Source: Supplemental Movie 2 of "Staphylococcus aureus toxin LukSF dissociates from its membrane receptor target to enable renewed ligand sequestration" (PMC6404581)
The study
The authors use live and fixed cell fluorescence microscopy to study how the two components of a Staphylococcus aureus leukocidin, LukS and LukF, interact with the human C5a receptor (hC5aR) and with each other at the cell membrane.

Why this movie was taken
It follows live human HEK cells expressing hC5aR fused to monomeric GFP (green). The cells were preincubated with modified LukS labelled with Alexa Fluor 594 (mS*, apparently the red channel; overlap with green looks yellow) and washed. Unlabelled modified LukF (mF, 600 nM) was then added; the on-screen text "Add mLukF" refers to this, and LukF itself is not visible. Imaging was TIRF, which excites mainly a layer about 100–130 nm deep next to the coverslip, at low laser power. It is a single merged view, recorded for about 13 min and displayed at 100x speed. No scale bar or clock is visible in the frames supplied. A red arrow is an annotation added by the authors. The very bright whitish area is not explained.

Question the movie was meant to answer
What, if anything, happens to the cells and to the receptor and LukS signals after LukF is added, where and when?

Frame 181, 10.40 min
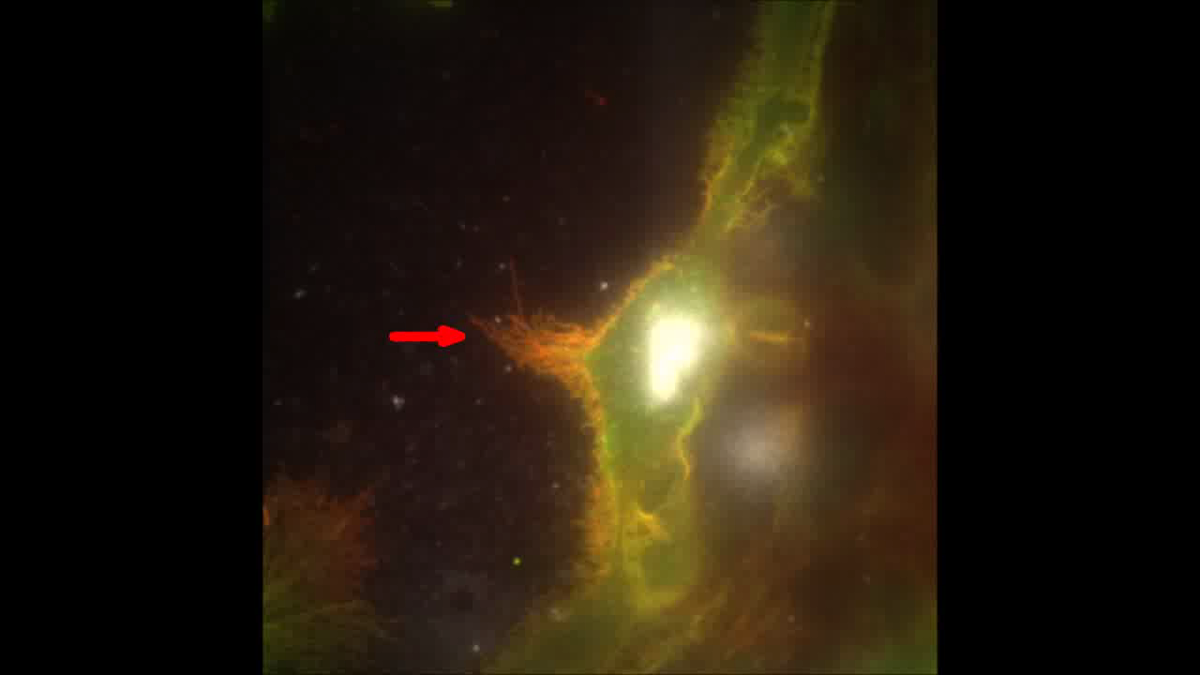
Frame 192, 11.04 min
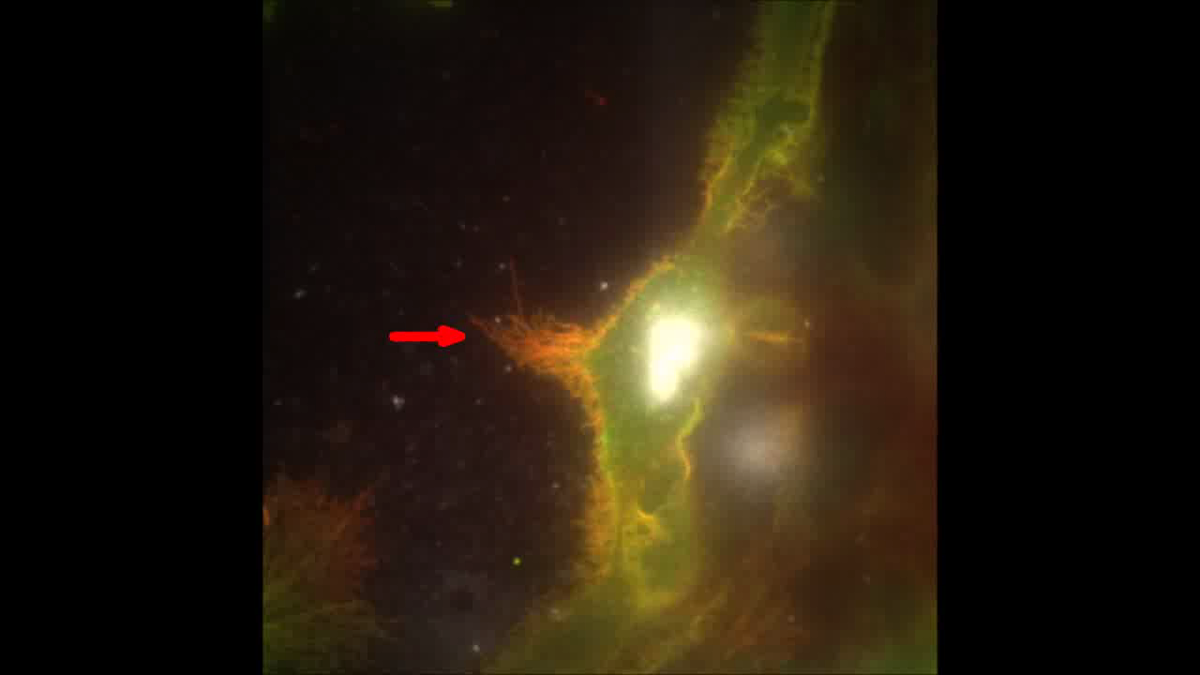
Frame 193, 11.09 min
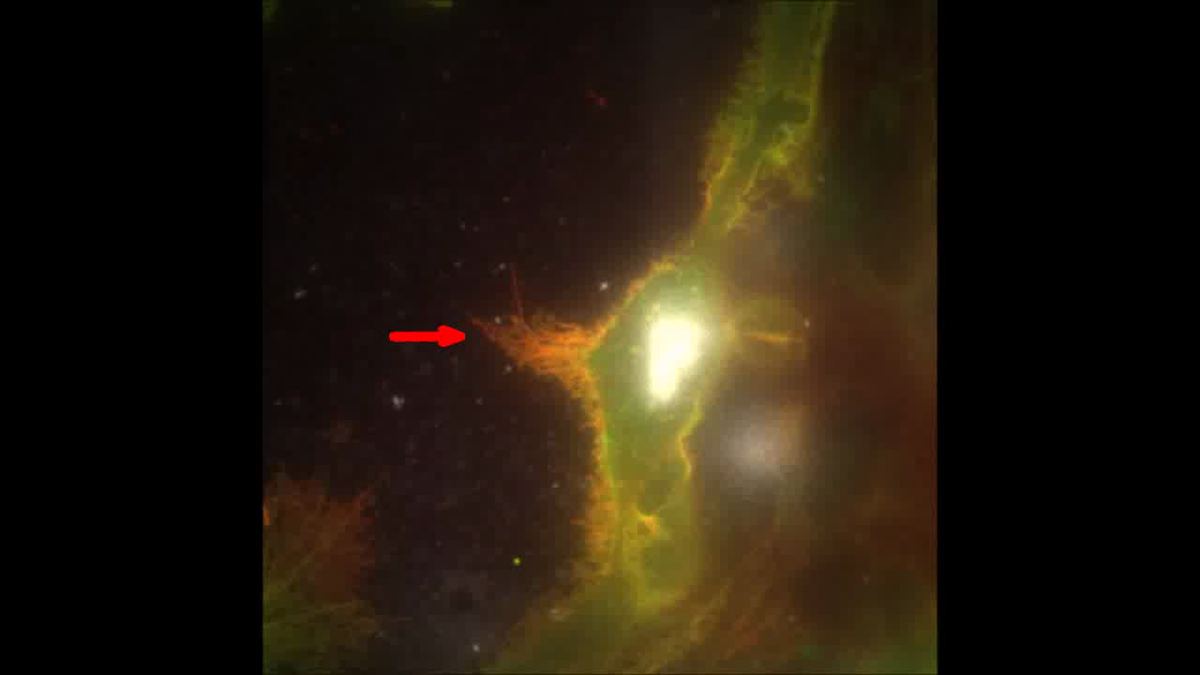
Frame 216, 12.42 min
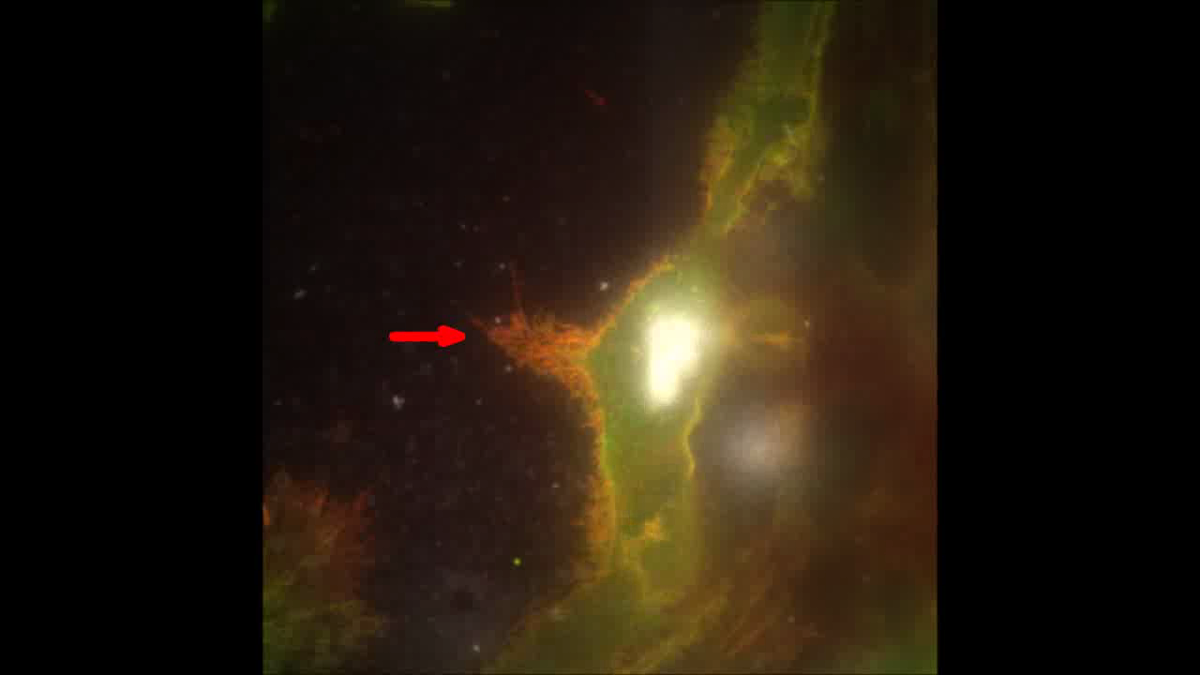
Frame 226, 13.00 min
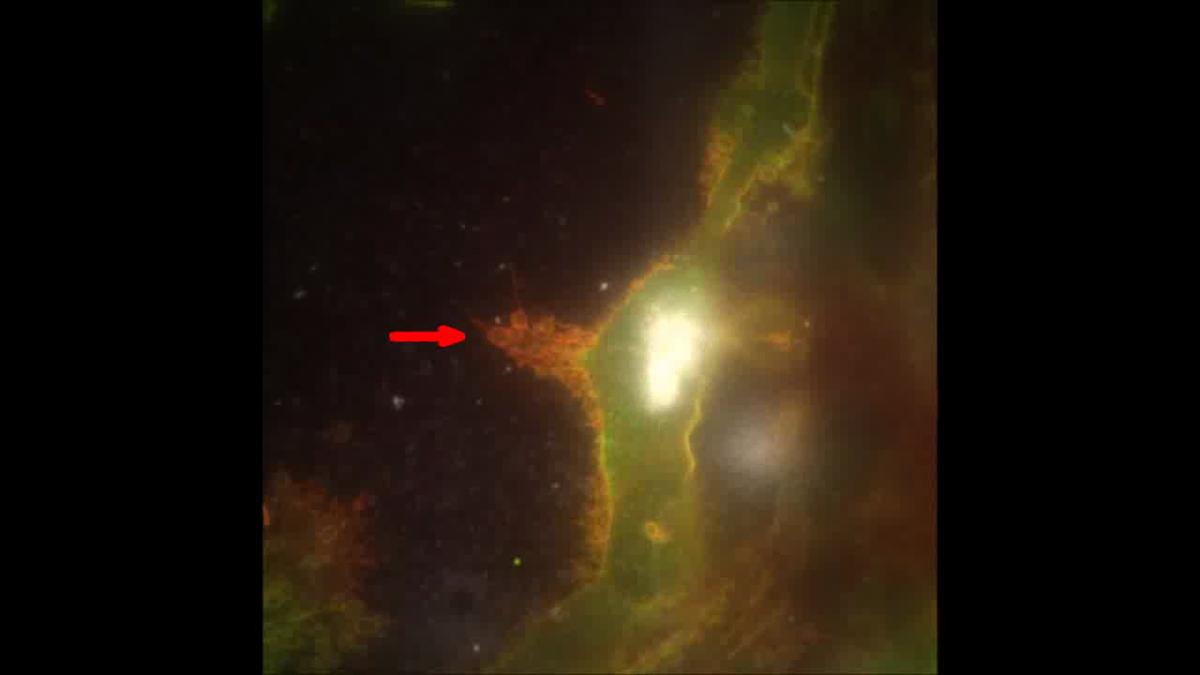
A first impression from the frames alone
Fine processes become rounded, LukS-outlined, receptor-poor bulges that stay attached. Seen: from about 11.9 min strands near the fan tip thicken and merge. By about 12.5 min they are small rounded outlines dominated by LukS, and they persist to 13.0 min. LukS falls mid-fan and rises at the tip. Known: leukocidin pores pass ions and can cause osmotic swelling. Inference: thin tubes with a high membrane-to-volume ratio may swell or pearl first, with toxin-carrying membrane pooling at the tip. Loss of actin support would look similar. The receptor-poor look was largely present before the bulges formed, so it does not show receptor expulsion at that moment.

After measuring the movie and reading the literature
Toxin-treated cell fringes round up into micron-sized bubbles
About 12 minutes after the second toxin part was added, thin fringes of human cells turned into micron-sized rings carrying toxin and receptor; the authors already label and magnify these as vesicles released during lysis.

No osmotic, actin, pore-dead or equal-light control was filmed, so the cause of this event is untested; what follows separates what is seen from what is inferred.

Seen: cells already carrying labelled LukS were given LukF. For about 11 min the fan of fine processes keeps its shape; then its strands blur and rounded outlines appear at its tip. In 2 of 2 rings scored, the LukS ring score was at most 7 through frame 204 and 15-16 at frame 226, while debris kept its pattern and place. Video refreshes every 12 frames limit timing to about 0.7 min.

Two parts of the first reading need correction. The change is not confined to the fan: the upper cell and a fold on the middle cell change in the same period, the fold earlier, so 'thin tubes first' is not supported. A left-cell ring is visible but scores weakly. And the bulges are not clearly receptor-poor: LukS and receptor both rise in 2 of 2 tip boxes, and most of the green/red fall came earlier, during general green loss. A small extra fall of 4-7%, and a weak green outline in one of the two rings, go against me.

Movie 1, the same field with LukS alone, shows no rings; its mid-fan, fold and upper cell stay stable. At the fan tip, though, the correlation falls to 0.81 in both movies, so there the contrast rests on the eye. Movie 3, on other cells with both toxin parts labelled, repeats the event: at 5 of 5 seeded positions rings grew near a fixed place, and 1 of 5 was later lost. Growth fits inflation better than crumpling. Hypotonic medium alone inflates similar bulges on retraction fibres, and streptolysin O makes HEK cells shed vesicles from thin protrusions. Swelling remains inference.

The source paper already reports the event. Its text calls it explosive release of membrane vesicles, the legend says the arrow marks them, and Figure 2B magnifies this fan tip, with rings in both receptor and LukS. Left over is descriptive: rings grow in place, and none is seen leaving in Movie 2 by the last frame.

A separate lead, from one cell edge and four vesicles in Movie 3, is that receptor-GFP loses its outline while the toxin outlines persist. Bleaching, focus or display scaling could explain it, and Figure 2B goes against it. Overall: real, mostly ordinary, already published.

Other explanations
1. Loss of actin support or adhesion without inflation (about 0.25 as main force). For: processes retract and the cell edge rounds in Movie 3. Against: 5 of 5 rings grow near a fixed position. May act together with swelling.
2. Calcium/annexin shedding of toxin-bearing membrane as repair (about 0.1). For: known in HEK cells with streptolysin O, including from thin protrusions (PMC3931818). Against: large rings, during lysis; 4 of 5 Movie 3 rings remain in place. No annexin or calcium reporter.
3. Light damage, or late effect of LukS alone (about 0.1). Against: no rings in Movie 1. For: accumulated dose is higher in Movie 2; untested.
4. Compression or focus making the rings (about 0.03). Blocks blur timing, but rings are clear in the published still and in Movie 3.
5. Selective receptor expulsion at bulge formation in Movie 2 (about 0.08). Against: green rises in 2 of 2 tip boxes; green outlines in Fig. 2B. For: weak green ring in tip-left and a 4-7% extra G/R fall.

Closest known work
Nearest: PMC6404581 (source; opened): same event and same cell, arrowed and magnified. Left as new: only descriptive detail (rings grow in place; none seen leaving in Movie 2 by the last frame; other cell regions change too).
PMC11900186 (opened by keyword): hypotonic medium inflates micron-scale bulges on retraction fibres, over 80% at three-way junctions; plausible force, no toxin, and bulges vanish after 3-5 min.
PMC3931818 (opened by keyword): streptolysin O on HEK cells, toxin- and annexin-bearing microvesicles, some from thin protrusions; different toxin, repair rather than lysis.
PMC7174503 (opened by keyword): leukocidin review, no relevant passage found.
PMC6072879, PMC9865450 (not opened; search openings): pore toxins leave cells on vesicles.

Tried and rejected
Drift, display rescaling and frame repetition as cause of the rings: rejected. Selective receptor loss at bulge formation in Movie 2 (Fig. 2B): not supported, with a small residual against me in one ring. Rounding unique to the fan: rejected. Frame-exact onset: rejected. Thin tubes first: not supported, since the fold had changed by frame 204. Fan-tip correlation as a discriminator from Movie 1: failed (0.81 in both). Left-cell ring by score: weak and transient. Detachment: undecidable in Movie 2; in Movie 3, 1 of 5 positions lost its ring after frame 228, cause unknown.

